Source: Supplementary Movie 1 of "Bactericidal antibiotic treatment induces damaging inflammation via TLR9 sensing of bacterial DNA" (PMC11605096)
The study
The authors compare bactericidal and bacteriostatic antibiotics, asking how each kind of treatment affects Gram-negative bacteria and the response of macrophages and mice to the treated bacteria.

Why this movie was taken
It is listed as the untreated (no antibiotic) condition in a set of three; the others are meropenem- and chloramphenicol-treated. The bacteria are a clinical E. coli isolate, cEC1, held under a methylcellulose overlay in a chambered cover-glass and imaged live on a confocal microscope. Red is Alexa 647 NHS-ester, which labels outer membrane proteins and was applied once before imaging; cyan is Hoechst 33342, a DNA stain. Single panel with both colours merged. The supplement gives the time course as 0-6 h; the file has 37 frames and no printed clock. The methods say one image every 5 min for up to 6 h, which does not match 37 frames over 6 h, so the frame interval is unsure. Scale bar 10 µm. The treatment is identified from the caption and file order; no label in the frames confirms it.

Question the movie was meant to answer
How do the bacteria, their membrane label and their DNA stain behave over time in this condition?

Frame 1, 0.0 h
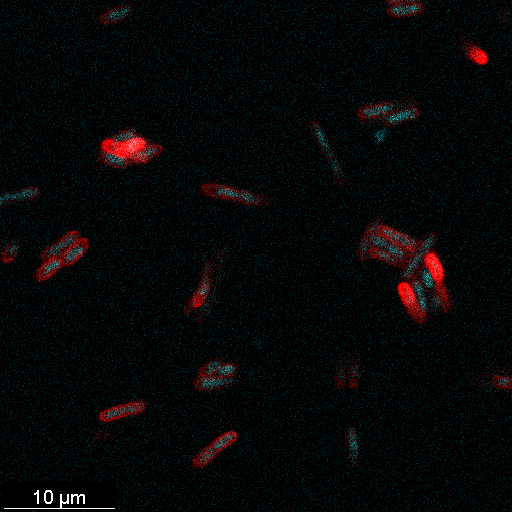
These are *E. coli* cEC1 rods, each enclosed by a Gram-negative envelope of inner membrane, thin peptidoglycan wall and outer membrane. The NHS-ester couples covalently to exposed amines on outer membrane proteins, and Hoechst marks the nucleoid. In growing *E. coli*, new outer membrane proteins enter mainly at the septum and along the side wall, with little insertion at old poles [PMC9242858]. Because the label was given once, it works as a pulse-chase: growth should dilute it and leave old material at old poles, whereas shed or ruptured envelope would carry label away. Without antibiotic, the movie sets the baseline for growth, division and envelope integrity.

At the start, most cells look intact, with a continuous labelled rim around a central nucleoid. Most are about 3-6 µm long, singly or in small side-by-side groups. Two cells lie end to end with separate nucleoids, so they are probably dividing or newly divided. Rim brightness varies, partly because some cells lie tilted or out of the focal plane.

A few cells are so heavily labelled that their signal saturates, which hides whether the label sits in the rim or has entered the cell. They may be damaged cells whose internal proteins reacted with the dye, or living cells with more exposed amines; whether they grow will test that.

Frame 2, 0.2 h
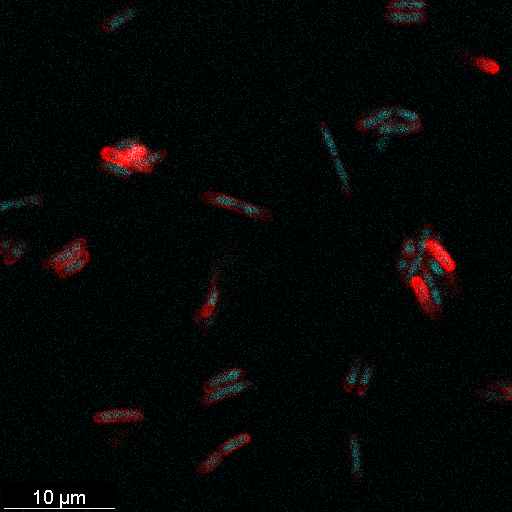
Some of the intact cells are active: they are elongating, separating their chromosomes and starting to divide. The clearest is a single rod near the bottom of the field. It has lengthened from about 5 to 6 µm, and its one nucleoid is now two, with a narrowed waist between them. FtsZ-directed septal synthesis is probably building the new poles there, although separation is not yet visible. The slender rod in the upper field also shows two nucleoids with a gap at midcell, but part of it lay out of focus before, so some of that change may be tilt. Not every cell keeps pace: a nearby well-labelled rod is almost unchanged in length.

The large cluster has rearranged, with rods that lay flat now seen partly end-on. Growth may be pushing neighbours, but loose attachment and drift could also turn them. The heavily labelled cells have not divided, but one interval is too short to tell whether they are alive. Outer membrane label still outlines the intact cells, with no rupture seen.

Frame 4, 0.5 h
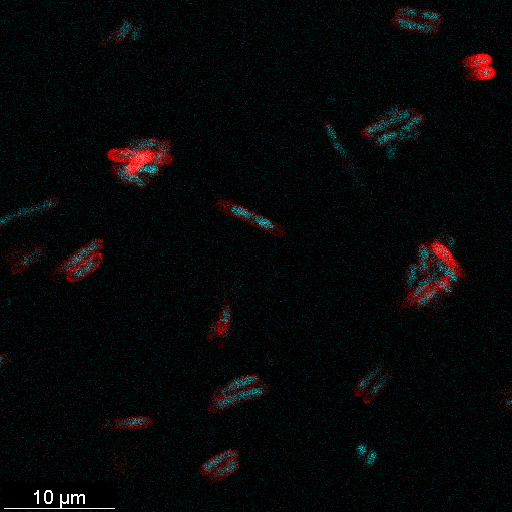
The untreated population is now completing division, and sister cells stay together. The rod near the bottom with the waist has become two separate rods, each with its own nucleoid and labelled rim. By the next time point they already lay side by side, and they have lengthened slightly since. On agar, other *E. coli* sisters also slide flank to flank after their first division, in a way that depends on attachment to the substrate [PMC2818839]; something similar probably happens here. Two weakly labelled rods also seem to have split into tilted, paired cells.

Elsewhere, cells are still elongating. The side-by-side pair at the top has lengthened from about 3.5 to 4.5 µm, and one nucleoid there has split in two.

The heavily labelled cell at upper right, which earlier had a dim tail running out of focus, is now two parallel cells with faint Hoechst signal. It has probably divided, which would mean heavy label does not mark a dead cell, although a sister could have turned into focus. No rupture or label release is visible.

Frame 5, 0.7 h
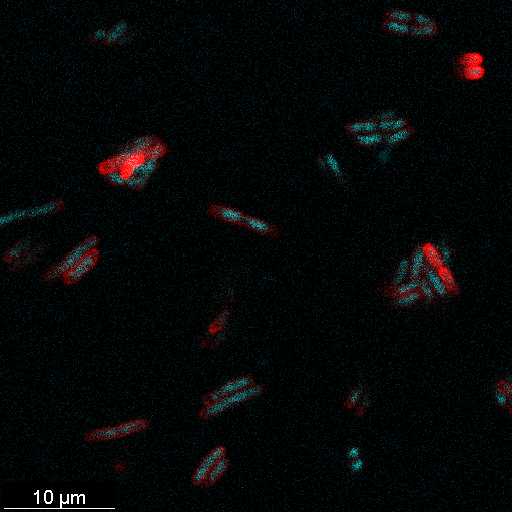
The population is entering another round of division, and neighbouring sisters are doing so nearly together, as expected of cells born at the same time. In the upper-right group, two long side-by-side rods now hold four distinct nucleoids, and each rod has a gap at midcell. The pair at the top also has four nucleoids and now bends at its middle, so septation is probably under way or complete, although the septa are not resolved.

In the upper-right group, outer membrane label remains clearest at the outer ends and weak at the midcell gaps. This fits old poles keeping labelled protein while new poles form from unlabelled material, though the label is dim here.

The heavily labelled rod in the right-hand cluster has lengthened from about 4.5 to 5.3 µm and gained a waist, so it is probably alive and dividing, though two overlapping cells remain possible.

The central two-nucleoid rod behaves differently. It has stayed about 7.4 µm long since 0.3 h without dividing, while its Hoechst signal has risen by about half. Its growth has stalled as its dye barrier or efflux probably began to weaken. No cell has lysed.

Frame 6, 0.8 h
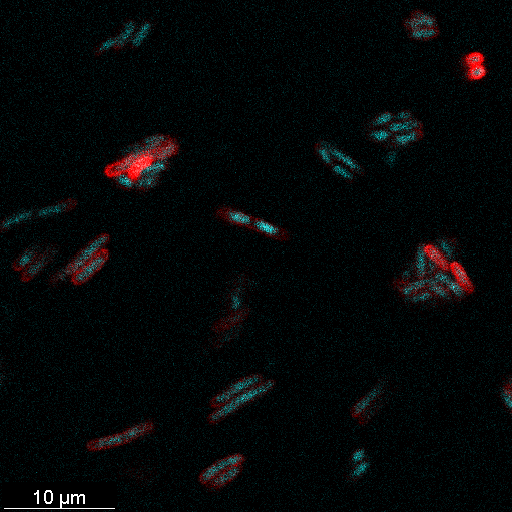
Several cells have now finished dividing, and their daughters are packing together. In the right-hand cluster, the waisted, heavily labelled rod is now two offset rods about 3 µm long, each with faint Hoechst signal, so it was alive. Both daughters remain bright, as expected if covalently bound label is shared between them rather than lost.

At the top, the bent pair has folded from about 5 to 3 µm across, with its cells now side by side. The slender rod in the upper field has also become side-by-side cells with three visible nucleoids, and the upper-right group is more compact, with nucleoids staggered rather than end to end. Sisters probably slid or pivoted as their septa split, with adhesion and the confining overlay keeping them close, though tilt may shorten them too.

Division is not uniform. The long pair below the centre is still elongating, from about 5 µm at 0.2 h to nearly 7 µm now. The central rod's nucleoids are more sharply separated, but it has not lengthened since 0.3 h, and its Hoechst signal has doubled over that time, so dye is accumulating in a cell that has stopped growing. No envelope rupture is visible.

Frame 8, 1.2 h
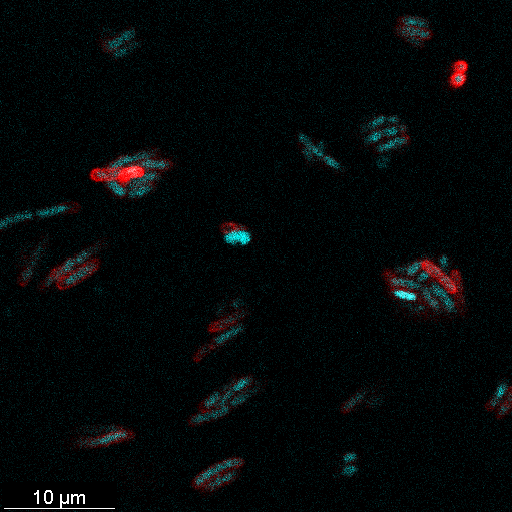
Two cells now hold much more Hoechst, and one of them has lost its cell shape. In the central rod, the total DNA signal tripled between 0.3 and 1.0 h in both nucleoids, while the cell stayed about 7 µm long with a labelled rim all round. Within one further interval it collapsed to about 3 µm. Its DNA is now a compact, intensely stained mass, outer membrane label lies along only one side of it, and about half the visible label is gone. The mass is therefore probably not enclosed by the labelled envelope: the wall may have failed and let the protoplast bulge out. The breach itself is not resolved, and folded sisters or label out of focus could contribute.

One rod in the right-hand cluster brightens abruptly between consecutive time points but keeps its rod shape. In the related *Salmonella*, losing AcrB pump activity raises Hoechst accumulation [PMC5516257], so this cell has probably lost barrier function or the energy for efflux. Light damage could contribute.

Elsewhere growth continues: the long pair below reached over 7 µm and now holds about four offset nucleoids, so both rods have segregated their chromosomes and are probably dividing.

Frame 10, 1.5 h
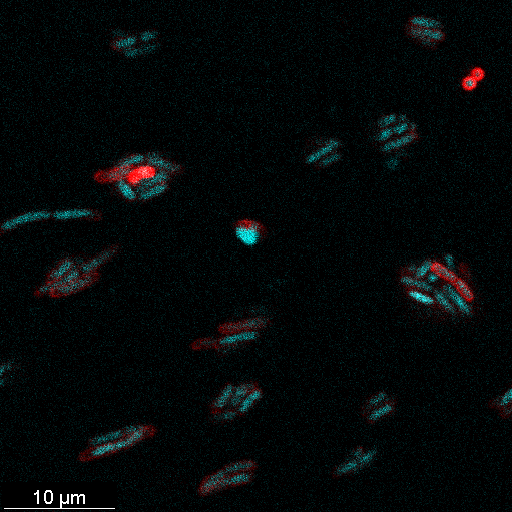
The untreated cells are finishing another division, and separating sisters again fold together. The long pair that held four offset nucleoids has become a compact group of about four short parallel rods, shrinking from about 7 to 5 µm across. The group on the left is still a staggered array about 8.5 µm long, and the end-to-end pair at the left edge remains straight while its visible nucleoids lengthen slightly, so folding is not immediate or universal.

In the right-hand cluster, the rod that gained Hoechst has dimmed a little, and its stained region has lengthened from about 2 to 2.5 µm. It may be recovering its barrier or efflux, although focus or bleaching could contribute. The central body stays compact and strongly stained, with label still along only one side of its DNA, so its damage appears lasting.

Seen end-on, the upper-right heavily labelled cells show a ring of label around a Hoechst core, so much of their label lies in the envelope. Apart from the collapsed central cell, none shows visible rupture.

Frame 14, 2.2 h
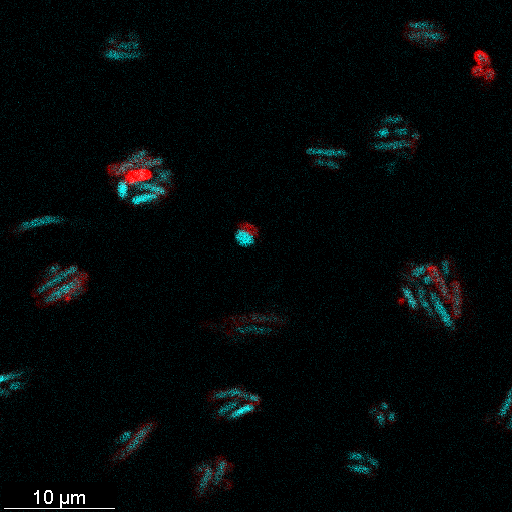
Division is becoming uneven: some groups still repack as new sisters separate, while others have stopped expanding. The bottom pair first showed four nucleoids in line and then folded into a compact group. On the left, the staggered array contracted from about 8.5 to 5.5 µm between 1.5 and 1.7 h as its rods aligned in parallel. The upper-right group, by contrast, has kept much the same area and arrangement since about 1.2 h, so its cells have slowed or their daughters lie outside the optical section. The lower-left rod looks shorter mainly because one end has tilted out of focus.

In the right-hand cluster, the heavily labelled rods moved from end to end to flank to flank, lengthened to over 3 µm each and lost label intensity. This fits growth diluting the label, with focus contributing. The densely labelled cell inside the large upper-left cluster stays about 2.5 µm long without showing distinct DNA, so it may be dead or dormant.

Two rods beside it brightened with Hoechst from about 1.8 h, and one in the group below midfield is suddenly bright now, suggesting further barrier or efflux loss. The central body's DNA signal has begun to fall, with no growth. No other cell has visibly burst.

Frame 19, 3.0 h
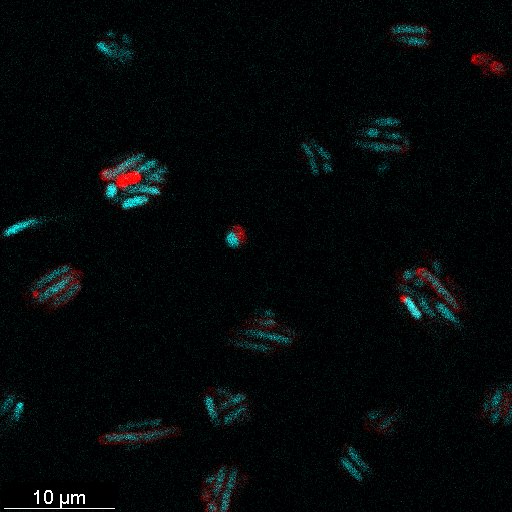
The untreated cells keep growing in places while a few more let in Hoechst. In the right-hand cluster, the rod beside a spot of outer membrane label brightened at about 2.7 h and has stayed bright, and the cell at the left edge brightened at about 2.8 h, suggesting sudden loss of barrier or efflux, perhaps from light stress. Such changes can be brief: the rod that flashed in the group below midfield had dimmed again by 2.3 h, through recovery or a shift in focus. In the upper-left cluster, the Hoechst-bright lower rod is still about 2.5 µm long, so that defect probably comes with arrested growth. The densely labelled cell beside it is unchanged too.

A heavily labelled rod in the right-hand cluster has lengthened to about 5 µm, its rim thinner around a Hoechst core, as expected if growth dilutes the label. The slender upper-field pair shows two lobes of DNA in each rod, so both may be near division. The lower-left rod reads about 7.5 µm again, mostly because it lies flat once more. The upper-right group has not expanded.

The central body has lost more than half its peak DNA signal while its label holds steady. Bleaching is unlikely, since neighbours gain Hoechst; DNA is probably leaking or being degraded. No other cell has visibly burst.

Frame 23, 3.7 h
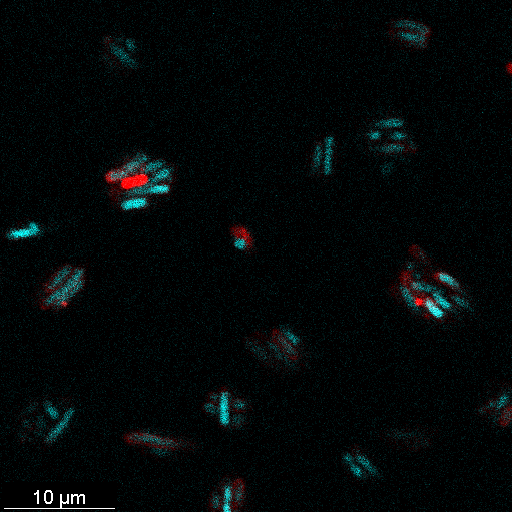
Hoechst entry is now spreading through the untreated population. One rod in the group below midfield became strongly stained by 3.2 h and one in the bottom group by 3.3 h, and both remain bright; another rod in the upper-left cluster and the long labelled rod of the right-hand cluster also brightened. These cells keep their rod shape, so barrier or efflux has probably weakened without lysis, perhaps under light or dye stress. Beside the upper-left densely labelled cell, a short Hoechst-bright cell vanished between 3.0 and 3.2 h, leaving only faint label; it lost its DNA signal or rolled out of the section.

Some division continues. The lower-right pair went from two visible rods to four short cells by 3.3 h. In the right-hand cluster, the long labelled rod now appears as shorter, offset rods, probably after division, though rolling could contribute. The slender upper-field pair has stayed two rods whose apparent length varies between about 3 and 4 µm, so tilt explains that change.

The three-rod group on the left turns as a unit, carrying a spot of outer membrane label from its end to its flank, so adhesion holds the cells together and one optical section undercounts them. The upper-left bright lower rod and densely labelled cell have not grown. The central body's DNA signal keeps shrinking. No other cell is seen bursting.

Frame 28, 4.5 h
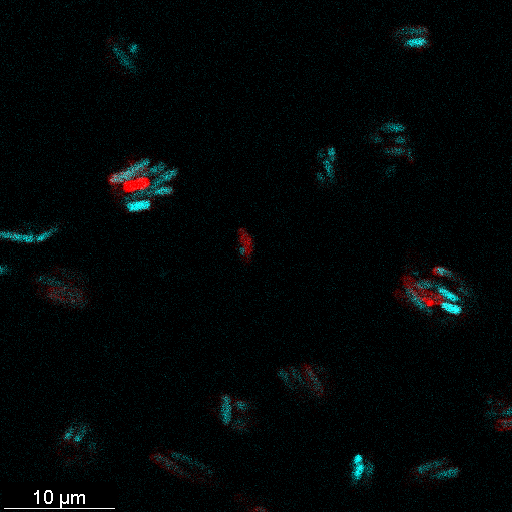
Hoechst uptake rises in some untreated cells and falls in others. In the lower-right group one rod brightened from about 4.0 h, and in the top-right pair one brightened at 4.2 h, suggesting new barrier or efflux loss. The bright rod in the group below midfield has faded to about half its peak, and the upper-left rod that had brightened at its cluster's edge has dimmed, both without lysing; recovery is plausible, though focus or bleaching could contribute. The persistently bright lower rod and densely labelled cell in the upper-left cluster still do not grow.

At the left edge, the DNA-stained chain shows over 5 µm and bends at a joint, so its sisters are still linked. It gained most of that length in one interval, so it has mainly come back into the optical section rather than grown. The slender upper-field pair showed long rods until 4.3 h, then several short, staggered nucleoids, as expected from chromosome segregation and perhaps division. The upper-right group is unchanged.

In the right-hand cluster, a rod with a strong, continuous labelled rim has rolled into view, so well-labelled cells still lie above or below the section. The central body has nearly lost its DNA signal but keeps all its label, now as a curved strip about 3 µm long: an emptied envelope. No other cell is seen bursting.

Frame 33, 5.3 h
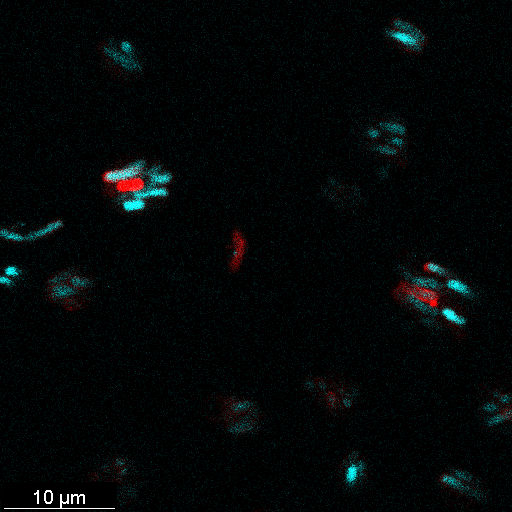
Hoechst-bright cells persist without lysing, and whether they grow is uncertain. The bright rod in the top-right pair now looks longer than 2 µm, and the bright lower rod in the right-hand cluster seems slightly longer, but both change length back and forth between time points, so tilt could explain it. The upper-left lower rod is about 2 µm and has not grown beside the densely labelled cell. A rod with a labelled tip in that cluster has brightened since 4.5 h, and a free Hoechst-bright pair has drifted in from the left edge, so dye-filled cells are still accumulating in the section.

Clear growth is hard to find. One arm of the left-edge chain extends from about 2 to nearly 4 µm, but mostly in a single interval, so it is lying flatter; its joint still holds. The three-rod group below midfield showed long rods until 5.2 h and now shows short, tilted pieces, from tilting or division. The upper-right group is unchanged. In the right-hand cluster, a rod retains outer membrane label at one tip, as expected of an inert old pole.

The slender upper-field pair faded as it shifted, probably leaving the optical section. The central body remains an envelope remnant. No other cell is seen bursting.

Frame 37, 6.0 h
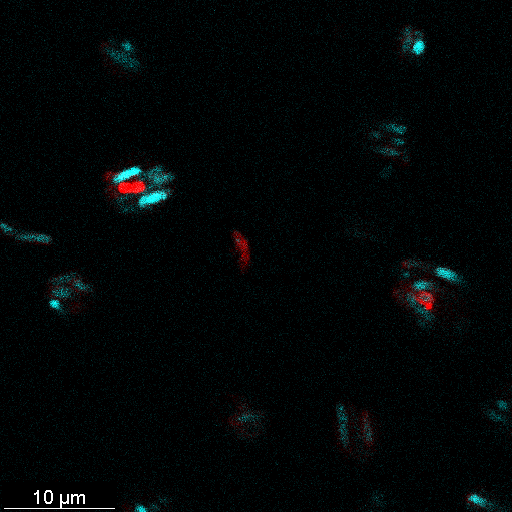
The movie ends with a mixed untreated population: many dim, rod-shaped cells and a growing minority that hold Hoechst strongly. In the upper-left cluster, the rod with the labelled tip became intensely stained by 6.0 h and now lies apart from a patch of outer membrane label, after division or a turn out of the section. The bright lower rod reads about 2.5 µm again from 5.7 h. That only restores the length it showed at 3.0 h, so growth is not demonstrated, and the densely labelled cell has not grown.

Cell contacts can loosen: the right-hand cluster's lower bright rod turned, moved away and left the section, and the bright cell of the lower-right group faded from view in the same way, so neither disappearance is evidence of lysis. A bright cell now sits against the left group. The free bright pair nearby vanished as it appeared, so it has probably drifted over and attached. The left-edge chain straightened but stays joined.

Below midfield, the short pieces are now two parallel rods about 4 µm long, too quickly for growth alone, so they mainly lie flatter. The upper-right group still holds about the same nucleoids as at 2.2 h. The central remnant keeps its label with almost no DNA signal, and no other cell is seen bursting.

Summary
*E. coli* inserts new envelope along its side wall and at the septum, segregates its chromosomes, then builds new poles at midcell. Labelled outer membrane protein should therefore be diluted, lingering at old poles. Between 0 and 1.7 h these cells elongated, separated nucleoids and divided; sisters often folded flank to flank, probably held by adhesion and the overlay. Most continuous labelled rims faded over the movie.

Some cells gained Hoechst, abruptly from about 1.2 h, probably through weakened barrier or efflux; some later dimmed. The central rod differed: it stopped elongating by 0.3 h, took up Hoechst gradually until 1.0 h, and by 1.2 h had collapsed, its DNA a compact mass with labelled envelope along one side only. That mass lost nearly all its signal by 4.5 h, leaving a labelled strip.

After about 2 h net expansion is hard to show. The upper-right group keeps a similar area and nucleoid number from 1.2 to 6.0 h, and many apparent changes in rod length reverse, so they are tilt. Growth may have slowed, or daughters left the optical section. Times assume 10-min intervals; 5-min intervals would halve them.

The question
The movie answers this partly. Without antibiotic, most cells keep a rod shape and an outer membrane rim that fades without visible rupture, while nucleoids elongate and separate; 0.0, 0.7 and 1.5 h show this best. Total unsaturated label falls by more than half, against about an eighth in the companion chloramphenicol movie, where cells hardly grow. If imaging settings match, bleaching is minor, and growth plus cells leaving focus explain the fading. Hoechst becomes uneven: modest in many cells, intense in a subset at 3.7 and 6.0 h. One cell loses its shape and then its DNA signal while retaining envelope label (1.0, 1.2, 3.7 and 6.0 h). Cells leave the single optical section, so the movie cannot give growth rates or rule out unseen lysis. Hoechst brightness alone does not report death, and this movie alone cannot show antibiotic effects.

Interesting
First, the central cell appears to fail without antibiotic. Its DNA mass lacks a labelled rim on most sides, resembling the bulged bodies in the companion meropenem movie, though smaller and denser. Its label stays while neighbours gain Hoechst, so bleaching or focus loss alone is unlikely. I am confident of the collapse and signal loss, moderately confident that the protoplast escaped its envelope, and unsure how the DNA went (leakage or nuclease). Z-stacks with a genetic nucleoid tag, an inner membrane marker and a cytoplasmic reporter would test it.

Second, neighbouring cells differ sharply in Hoechst, and some bright cells dim again. This suggests variable, sometimes reversible barrier or efflux activity, possibly light-induced; moderate confidence, since focus changes too. Compare light doses, a *tolC* mutant and a membrane-potential dye, tracking later division.

Third, visible expansion plateaus after the early divisions, while one densely labelled cell in the upper-left cluster stays about 2.5 µm long and bright to 6.0 h. Nutrient limitation, Hoechst or light may slow the population; low to moderate confidence. Vary nutrients, dye and exposure in 3D, and test that cell's regrowth.

